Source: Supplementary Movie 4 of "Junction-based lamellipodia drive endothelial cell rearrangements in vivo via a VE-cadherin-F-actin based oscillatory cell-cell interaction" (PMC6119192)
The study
The authors film endothelial cells, which line blood vessels, in living, anaesthetised zebrafish embryos. They ask how these cells move and change shape while staying attached to each other, following F-actin and junction proteins at cell-cell junctions.

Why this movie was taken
Most of the study films a newly forming vessel in the back of the embryo; this movie looks at junctions in an established larger vessel, the dorsal aorta, for comparison. The embryo carries Tg(fli:Gal4ff; UAS:EGFP-UCHD); no drug or mutation is mentioned. EGFP-UCHD (labelled UCHD-GFP in the frames) reports F-actin in endothelial cells. Single panel, one channel, inverted contrast: darker means more signal. Confocal stacks, apparently shown as projections, one per minute; the printed clock runs from 0 to 99 min. Scale bar 5 µm. Black arrows were added by the authors to point at places on a junction. The age is unclear: about 32 hours after fertilization in the movie description, 2 days in the matching figure legend.

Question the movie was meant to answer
How do the shape, position and F-actin signal of endothelial cell junctions in the dorsal aorta behave over time?

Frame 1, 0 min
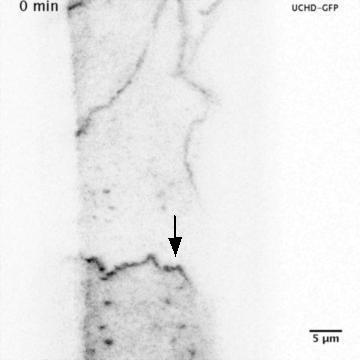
The dorsal aorta is lined by a single layer of thin, flat endothelial cells, and EGFP-UCHD, which binds F-actin, outlines where they meet. At these borders VE-cadherin holds neighbours together and connects through catenins to the actin cortex. The seal must hold against blood pressure and flow, yet stay adjustable enough for cells to change shape and shift past one another. In sprouting vessels, endothelial cells can extend actin-rich lamellipodia from the junction itself; the movie asks whether borders in this larger, established vessel are similarly active or fixed.

At the start the cells form a continuous sheet, with few, long borders. The arrowed border carries dense F-actin along a kinked, uneven line, and it splits briefly into two strands near one bend, possibly where the cells overlap. The borders farther up are thinner, fainter and mostly smoother, so actin load or tension may differ between contacts. The cell below the arrowed border has more diffuse signal than the one above, probably from uneven Gal4/UAS expression, so intensities cannot be compared directly between cells. Scattered F-actin spots within the cells may be cortical patches or small surface protrusions. One frame cannot show whether the kinks are stable or moving.

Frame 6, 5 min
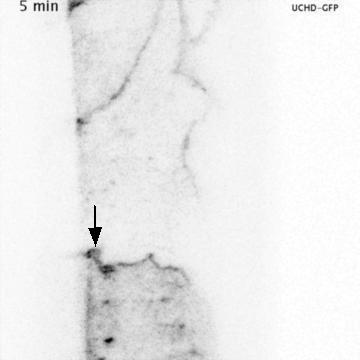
The endothelial cells are remodelling F-actin at short stretches of the junction while the border stays continuous. At the arrowed contact near the vessel's side, the line broadens over five minutes into a small, loop-like patch reaching about 1 µm toward the upper cell. At the neighbouring bend, F-actin thickens into a dense patch by 3-4 min, then becomes more diffuse. Both fit small junction-based lamellipodia, probably driven by Arp2/3-branched actin, but local folding or contraction could look similar. Without a junction marker, we cannot tell which cell protrudes.

The other arrowed stretch goes the opposite way: its thick, beaded F-actin condenses into a short bar at 3 min, then thins to a smooth line. The peak between them barely moves, so these changes are local, not drift.

The upper border loses its kinks, and its end at the vessel's side condenses F-actin into a dense patch at 2-5 min while shifting about 1.5 µm away from the arrowed border. Protrusion there, contraction, or tension straightening the line could explain this. Established contacts are therefore not fixed.

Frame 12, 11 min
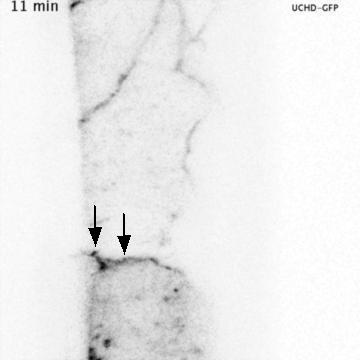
F-actin activity at the junction moves along the border: one site winds down while the next stretch switches on. The loop-like patch at the first arrow shrinks over these six minutes to a small spot, as expected if a brief protrusion retracted or its actin disassembled. The neighbouring bend keeps its dense patch, so turnover differs between sites only a micron or two apart.

The thin, sagging stretch beyond that bend (second arrow) gains F-actin at 9 min and broadens at 10 min. By 11 min its upper edge has bowed slightly toward the upper cell, with diffuse actin behind it. This order, actin first and displacement after, fits a junction-based lamellipodium, perhaps from the lower cell. The once-stable peak also flattens, so actomyosin tension straightening the border could contribute.

The upper border loses most of the dense patch at its end by about 7 min, and the end stops moving. F-actin rises instead farther along, including a small thickening midway, without a comparable shift. The arrowed contact stays continuous, suggesting that adhesion persists during remodelling.

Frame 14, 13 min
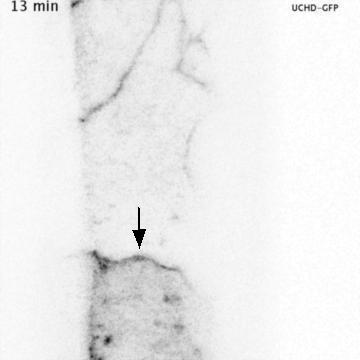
The junctional F-actin activity continues to travel along the arrowed border, and the bowed stretch resolves into a rounded arch toward the upper cell. At 12 min F-actin there forms a loose, partly doubled band; by 13 min it is concentrated in a short cap at the crest, while the stretch nearer the bend has thinned. The sharp corner on the far side has smoothed into the arch. Because the crest advances only slightly, this is mostly local reshaping. A small lamellipodium spreading sideways along the contact would fit, probably from the lower cell, but tension smoothing the corner could contribute.

The long-lived dense patch at the neighbouring bend now loosens into a mottled cluster, so that actin also turns over, only more slowly. The upper border loses its midway thickening and becomes smoother without moving, suggesting a transient actin accumulation that did not push the junction. Both borders remain continuous where clearly visible.

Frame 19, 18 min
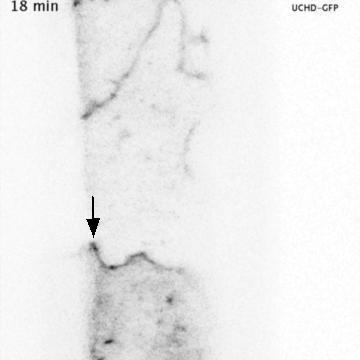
The arrowed border becomes more folded as F-actin activity returns to its end at the vessel's side, close to where the first loop-like patch had faded. F-actin gathers there into a compact tip from about 15 min, and by 18 min the tip has advanced toward the upper cell, further than the slight drift of the vessel. This suggests that a stretch of junction can be reactivated within minutes, perhaps by a new small lamellipodium.

At the arch, F-actin briefly doubles at the crest at 14-15 min, then merges into a thinner, sharper peak, so the shape outlasts the denser actin. The mottled patch in the intervening bend condenses to a spot, leaving a smooth trough. Tension alone should straighten this contact, so local protrusion, or slack in the junction, now fits better.

The upper border also reactivates: its F-actin thickens and kinks at 14-15 min, then leaves a short side spur and a broadened lower end. Both borders still look continuous.

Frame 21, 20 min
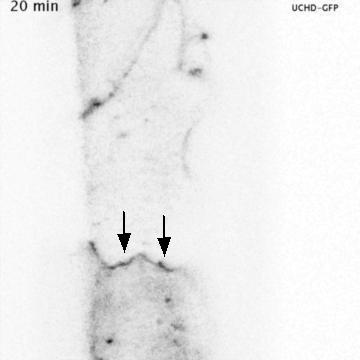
The arrowed border moves its F-actin from the arch's crest to both flanks, mostly between 19 and 20 min. The crest thins but keeps its position, while a dense patch with a slight bump appears on the far flank, which had been thin and smooth. On the near flank, the spot in the trough gives way to a longer thickened stretch. Local disassembly at the crest with new assembly beside it would fit, although filaments sliding along the junction, or brief actomyosin clustering, could look similar. The flanks have hardly shifted, so these are sites of actin enrichment, not yet clear protrusions.

At the vessel's side, the reactivated tip holds its position as its compact F-actin thins into a line, again leaving the shape in place after the actin declines.

The upper border concentrates F-actin into a dense patch near its lower end while the rest fades and the side spur disappears, so this contact also regulates actin locally. The arrowed contact stays continuous.

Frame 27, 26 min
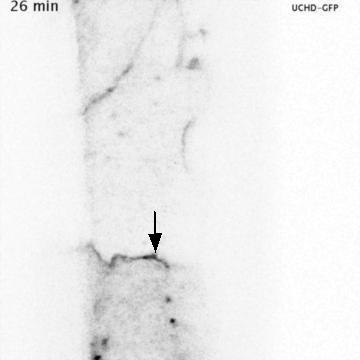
The two flanks of the arch now push toward the upper cell, so the actin patches left undecided at 20 min look more like junction-based lamellipodia than simple enrichment. F-actin thickens on both flanks first, then they bow outward at 21-22 min while the crest barely advances, turning the peak into a dome. The near flank broadens into partly separated strands at 23 min, as if a leading edge had moved ahead of the older contact. By 24-25 min it has become a steep shoulder, and its actin then thins while the shape remains. F-actin concentrates on the far shoulder by 26 min, leaving a flat-topped plateau. Tension could flatten the top, but not easily create this sharp new corner. The lower cell probably protrudes, though one actin marker cannot prove that.

The upper border disperses its dense patch within a few minutes and carries thickened actin farther along by 26 min, without comparable bending. The kinked border at the upper cell's far side condenses F-actin into a dense patch at 20-22 min that weakens but lasts to 26, so a third contact is active too. The arrowed contact remains continuous.

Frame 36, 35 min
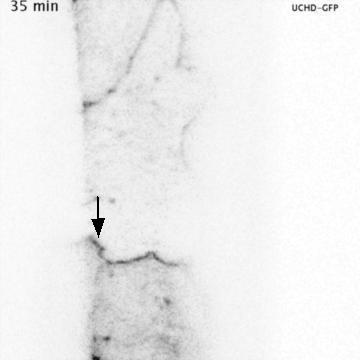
The lower contact gives back part of its advance, so its protrusive episodes look reversible. The near shoulder, whose F-actin had already thinned by 25 min, narrows to a small bump, sinks by 30 min and is nearly gone by 32 min, leaving a smooth sagging line. Without dense actin behind it, the shoulder was probably pulled flat by junctional tension or withdrawn.

The far shoulder stays active longer. F-actin thickens down its outer slope with a short spur at 28-29 min, then forms a dense, partly doubled patch at 30-32 min, as if a small lamellipodium overlapped the neighbour. By 34 min the actin has thinned to one line, leaving a single peak with little net advance.

Activity meanwhile spreads to the steep stretch beside the vessel's side, where F-actin thickens at 31-32 min. It is densest at the top at 33 min, as an irregular step bulges out, and the step remains to 35 min as its actin declines. The upper border gathers F-actin at its lower end, which shifts away from the arrowed contact; pulling or protrusion could explain this. Both borders remain continuous.

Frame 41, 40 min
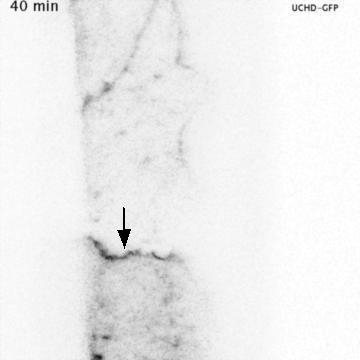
The lower contact starts another round of local remodelling, now along the stretch that had been pulled flat, so losing its earlier advance did not leave it inactive. F-actin thickens up the near slope of the peak at 36-37 min, then broadens into a looser band at 38-39 min as this stretch bows toward the upper cell. The order again fits a small junction-based lamellipodium, probably from the lower cell.

The single peak flattens and breaks up into small waves by 39-40 min, with dense F-actin left in a dip on its far side. Uneven protrusion along a slack contact could produce this, though local contraction may contribute. F-actin becomes very faint between the waves, which need not mean that adhesion is lost. Beside the vessel's side, the irregular step smooths by 37-38 min, then regains dense F-actin at its base by 40 min.

The upper border turns its lower end into a kinked step with two F-actin thickenings, so it too changes shape here, not only actin content.

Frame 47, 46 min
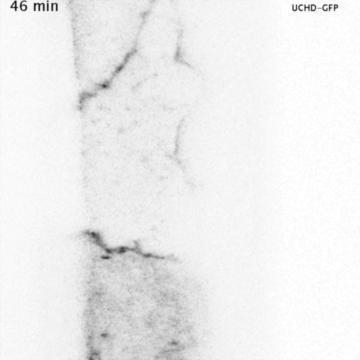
The lower contact moves a short stretch forward, and this time an F-actin patch is left behind in the lower cell. At the arrowed trough beside the vessel's side, F-actin breaks into a loose, partly doubled cluster at 42 min, then gathers into dense spots. By 44 min one spot has separated on the lower cell's side, while the continuous line lies closer to the upper cell. The isolated spot flattens and weakens by 46 min but is still distinct, near where the trough ran at 40 min. This fits a junction-based lamellipodium from the lower cell, with a new contact ahead and a remnant of the older one behind. A contractile actin cluster or internalized junction material could look similar, and a junction marker would be needed to decide.

Farther along, the small waves straighten into a thin line, probably under tension, while a short spur points toward the upper cell from 43 min. The upper border's midway thickening opens into two stacked bands at 41 min and stays broad to 43, perhaps a small lamellipodium there too. It then condenses, and F-actin is dense along much of the border by 46 min.

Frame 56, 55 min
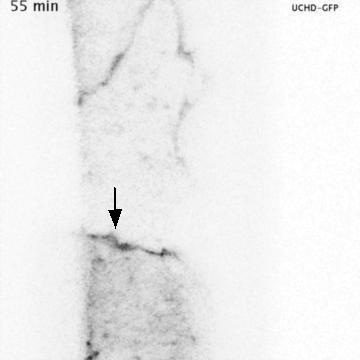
The lower contact moves its F-actin activity from the vessel's side to its far end, then abruptly back to the trough. Beside the vessel's side, F-actin widens into a loose, loop-like patch at 48-49 min and settles into a flat-topped line at 51. It thickens again at 52-53 min, then becomes one thin line with a steep drop by 54 min. This fits two short bouts of lamellipodial activity settling into a new contact.

The spur merges into a low arch, and F-actin gathers beyond it at the far end. Between 54 and 55 min a dense patch fills the arrowed trough, which rises slightly while the arch flattens; protrusion, or contraction taking up slack, could do this.

The isolated spot in the lower cell lasts to 48 min and disappears by 49-50. F-actin reappears at nearly the same place from 52-53 min and peaks at 54, which weakens the junction-remnant reading and favours a cortical patch.

The upper border loses most of its F-actin except a midway stretch, while the kinked border at the upper cell's far side briefly forms a triangular patch at 51-54 min.

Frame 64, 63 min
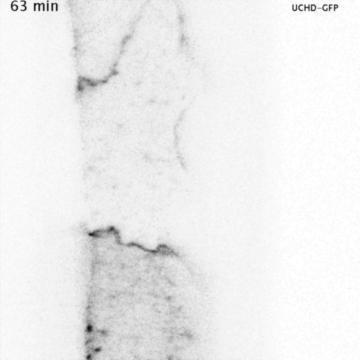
The lower contact builds another protrusion beside the vessel's side, and this one shows its two edges most clearly. At the arrow, F-actin bows into a small hump toward the upper cell at 56 min. By 57-59 min it forms an arch, with a fainter strand still spanning its base. The lower strand then fades, and by 62 min one continuous line follows the steep-sided arch. This sequence fits a junction-based lamellipodium whose front becomes the new contact while the older one dissolves, probably from the lower cell, though without a junction marker a fold remains possible.

The dense trough patch disperses by 58 min without lifting the contact much, so actin accumulation alone does not predict advance. F-actin then condenses into a bar at the far end at 59-60 min, which opens into a small loop by 63 min, perhaps the next protrusion.

The upper border becomes strongly active too. F-actin gathers at its lower end from 61 min and splits into two dense strands by 62-63 min, while this end shifts about 1 µm away from the arrowed contact. This also fits a junction-based lamellipodium, perhaps from the upper cell, though folding or contraction remains possible.

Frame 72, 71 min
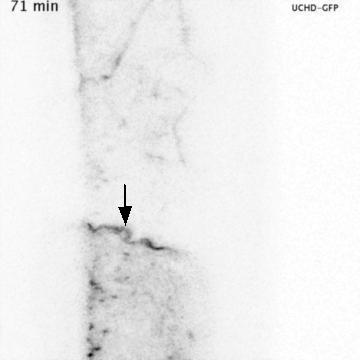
The lower contact loses one protrusion and starts another at the steep step beside the earlier arch. The far-end loop does become a protrusion: by 64-65 min its lower strand has gone and a single line follows a steep bump about 1 µm high. The bump then breaks down to a spur by 67-68 min and flattens by 70 min, so this advance is not kept. Meanwhile the step softens into a slope. Its F-actin thickens into a partly doubled band at 70 min (arrow), and by 71 min this has opened into a small loop bulging sideways along the contact as well as toward the upper cell. Two strands around a paler gap fit a junction-based lamellipodium with old and new edges both present, though a fold remains possible. Just beyond, F-actin concentrates into a dense, raised bend.

The upper border's two strands draw together into one line by about 67 min, farther from the lower contact, as expected if the front became the contact. Its lower end then loses most F-actin and straightens, perhaps under tension. The lower cell gains F-actin spots along its side from 67 min, probably cortical patches. The arrowed contact stays continuous.

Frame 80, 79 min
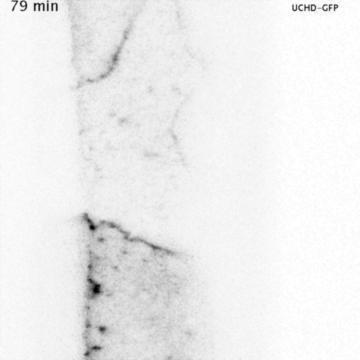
The lower contact resolves its latest protrusion and then relaxes, while F-actin activity returns to the vessel's side. The small loop becomes a single line by 72 min and a sharp step by 74 min, as expected if a junction-based lamellipodium's front became the contact and its older edge dissolved. The step gives way to a shallow slope by 78-79 min, and the dense bend beyond it flattens to a nearly straight line. Junctional tension probably pulls both out once local actin support declines, so little advance is kept here.

At the vessel's side, F-actin condenses into a dense spot by 76 min, and the tip beyond it extends toward the upper cell by 78-79 min, against the small opposite shift of the upper border. Renewed protrusion fits, though contraction at the notch could contribute. The lower cell's side spots coalesce into one large patch, perhaps a cortical actomyosin cluster.

The upper border rounds its corner into a smooth curve, then regains F-actin at 78-79 min without clear protrusion.

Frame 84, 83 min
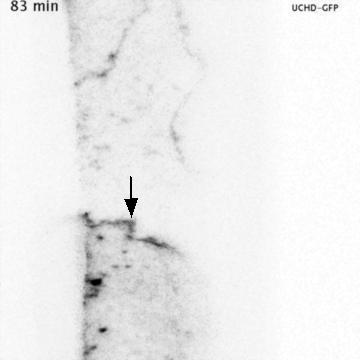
The lower contact launches another protrusion at the arrowed slope, where the earlier step had relaxed, and it moves mostly within the last minute. The slope first rounds into a thin arch ending at a small F-actin spot at 80-81 min. At 82 min diffuse F-actin widens its outer side, and by 83 min a mottled, square corner juts toward the upper cell and sideways across the vessel. The spot at its base barely moves, so the junction seems pushed out between fixed points, probably by a lamellipodium from the lower cell; tension alone should not create this corner. No separate older strand is clear this time.

At the far end, F-actin thickens and partly doubles from 81 min without clear advance. Beside the vessel's side, the dense spot disperses while the tip holds.

The lower cell's large patch swells at 80 min, then splits, consistent with a dynamic cortical cluster. The upper border kinks again as its F-actin gathers into two spots.

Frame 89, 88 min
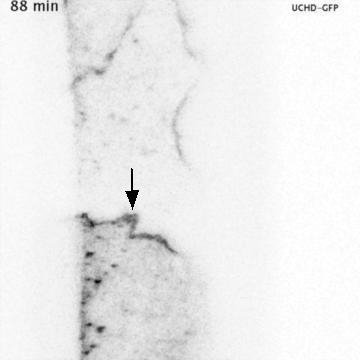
The lower contact now drives two neighbouring stretches forward, with the angle between them as a fixed point. At the far end, the thickened, partly doubled F-actin opens at 85 min into a lens with an old lower and a new upper edge. It becomes a single dome-shaped line by 86 min and gains a steep outer shoulder by 87 min. This fits a junction-based lamellipodium whose front becomes the contact, so the doubling I noted at 81-83 min without advance was probably its start.

The arrowed corner first pauses, its diffuse F-actin thinning to a line with spots at 84-86 min. It then thickens at 87 min and juts farther toward the upper cell by 88 min, slightly overhanging the junction beyond. Because the angle at its base stays put, local protrusion fits better than drift or tension.

At the vessel's side, F-actin returns to the notch without clear advance. The lower cell's large patch breaks into smaller spots, consistent with cortical turnover. The upper border keeps its kinks, and the lower contact remains continuous.

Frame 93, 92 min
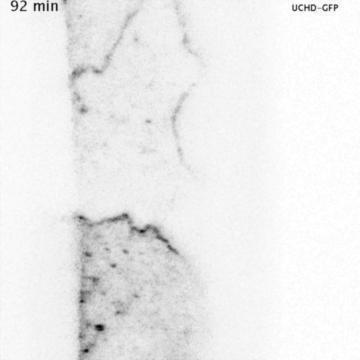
The lower contact fills in the angle between its two advanced stretches, so the fixed point I described at 88 min was only temporary. F-actin gathers at that angle from 89 min and splits into two levels at 90 min, with a new strand above the old vertex. By 92 min a single line runs nearer the upper cell, and the older vertex has faded. This again fits a small junction-based lamellipodium replacing the contact behind it, though tension pulling the sharp angle straight could contribute. The far dome becomes partly doubled, then folds into a dip with dense F-actin and a small hump.

Meanwhile the arrowed corner loses its overhang. Its diffuse F-actin shrinks to a short spur at 89-90 min and ends as a simple peak, so its forward reach mostly persists while its sideways reach is withdrawn.

At the vessel's side, the notch loses F-actin and smooths. The upper border's lower end gains F-actin at 90-91 min and shifts slightly away from the arrowed contact. Just beside it, the upper cell builds an F-actin streak along its side that ends in a dense spot by 92 min, so such patches are not confined to the lower cell. The lower contact remains continuous.

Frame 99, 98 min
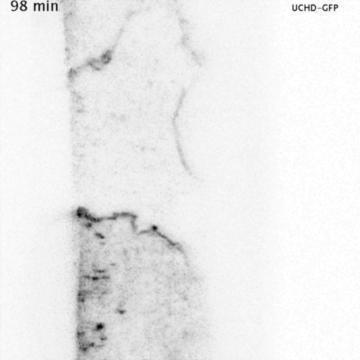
The upper border makes another protrusion-like double line, as it did at 62-64 min, but now at its kink. F-actin thickens at the kinked lower end by 95 min, the kink gives way to a slope, and by 97-98 min a partly doubled band closes into a small loop, shifted away from the lower contact. This fits a junction-based lamellipodium, perhaps from the upper cell, though a fold or pulling remains possible.

In the lower contact, the peak left at 92 min regains a sideways overhang by 95 min and keeps it as a flat-topped step. Beyond it, the small hump sends out an F-actin spur at 94 min that shrinks to a dense spot by 98 min, so this attempt probably aborted.

At the vessel's side, F-actin builds from 94 min into a broad patch as the tip advances slightly. The lower cell's cortical spots partly reorganize into short bars running across the vessel, possibly actin bundles. Both borders remain continuous where clearly visible.

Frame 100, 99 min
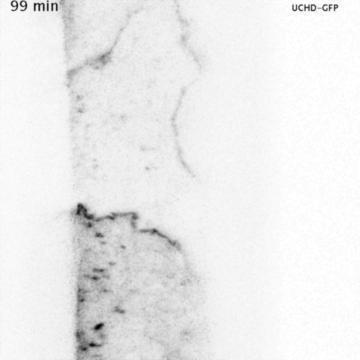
The endothelial cells are still remodelling their contacts as the movie ends. The upper border's small loop closes within a minute: its F-actin is now a straighter line along the edge away from the lower contact, with a diffuse patch behind. That fits a junction-based lamellipodium whose front becomes the contact while the older edge dissolves, though a fold pulled flat could look similar.

In the lower contact, the dense spot left by the spur disperses into a smooth, slightly thickened line without advance, supporting an aborted attempt. The flat-topped step keeps its shape while F-actin gathers at its corner. At the vessel's side, the broad patch resolves into a narrow peak with two strands, and its tip rises slightly, perhaps another protrusion starting. F-actin is faint at the step's base, which alone does not show a break in adhesion.

Over 99 minutes, these aortic contacts repeatedly changed shape in short local episodes, while staying attached as far as F-actin can show. Many single bulges flattened again, yet the lower contact ends about 5-8 µm farther along the vessel, and followable F-actin spots inside the cells moved at most about 3 µm the same way. The contacts therefore probably made real net progress, beyond tissue drift.

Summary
The dorsal aorta stays sealed by a thin endothelial sheet whose cell contacts are linked to F-actin, and those contacts keep remodelling. EGFP-UCHD shows F-actin gathering at stretches a few microns long, often before the stretch bows, doubles or forms a loop, then settling to one line. In the lower contact, activity moved from the vessel's side to an arch (5-18 min), then its flanks (20-26 min). The near flank flattened by about 32 min, so some advance was lost. Arches or loops formed at 56-62 and 70-74 min, a square corner at 83 min and a dome at 85-87 min. A far-end bump rose about 1 µm and was lost (62-70 min), and a late spur aborted (94-99 min). The upper border also doubled, at 41, 62-64 and 97-98 min. Junction-based lamellipodia, probably Arp2/3-driven, fit best, with tension likely flattening contacts afterwards. Comparable Arp2/3-dependent junction lamellipodia are known in cultured endothelium (PMC5738342). At the vessel's side both borders ended about 7-10 µm farther along the vessel, whereas followable F-actin spots inside the cells moved at most about 3 µm the same way.

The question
The movie answers much of this. Established aortic junctions are not static: the lower contact's irregular line (0 min) becomes an arch with F-actin on both flanks (20 min), a nearly straight stretch with a side spur (46 min), a square corner (83 min) and a flat-topped step (99 min). F-actin rises and falls locally within minutes, and visible borders show no lasting gap. The 56-62 and 85-86 min sequences best show two strands becoming one. Single bulges often flattened, but the contacts shifted several microns more than the spots within the cells, so uniform drift alone does not explain the net displacement. The spots may themselves be anchored or turn over, so cell migration and vessel growth are still not separated. Without a junction marker or single-cell labelling, the movie cannot prove lamellipodia, the protruding cell or intact adhesion.

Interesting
First, the lower contact bulged mostly toward the upper cell, and the clearest doubled episodes in the upper border at 62-64 and 97-99 min also shifted away from the lower contact. Neighbouring cells may therefore protrude in the same direction along the vessel. Flow is one candidate cue, but zebrafish aortic cells are reported unpolarized at 30 hours and polarized by flow between 48 and 72 hours (PMC4895482), so the uncertain age matters. Confidence is low to moderate. Mosaic labelling with VE-cadherin, and flow reduction, would test this.

Second, the shift is uneven: about 7-10 µm for both borders at the vessel's side, but about 5 µm at the lower contact's far end. Repeated small protrusions could ratchet contacts forward, or cells could migrate together or the vessel could turn slightly. The shift is clear; its cause is not. Tracking nuclei and surrounding tissue would separate these.

Third, the lower cell gained dense F-actin patches along its side, largest at about 80-84 min, and short bars across the vessel by 97-99 min; the upper cell formed a similar spot at 92-93 min. These could be cortical actomyosin clusters or actin at cell-matrix adhesions, which are present in the aorta at 2 days (PMC10214536), perhaps resisting wall stress. Confidence in the redistribution is moderate, in the function low. Imaging myosin and vinculin, laser cutting and altered blood pressure could test it; z-sections would exclude edge-on projection effects.

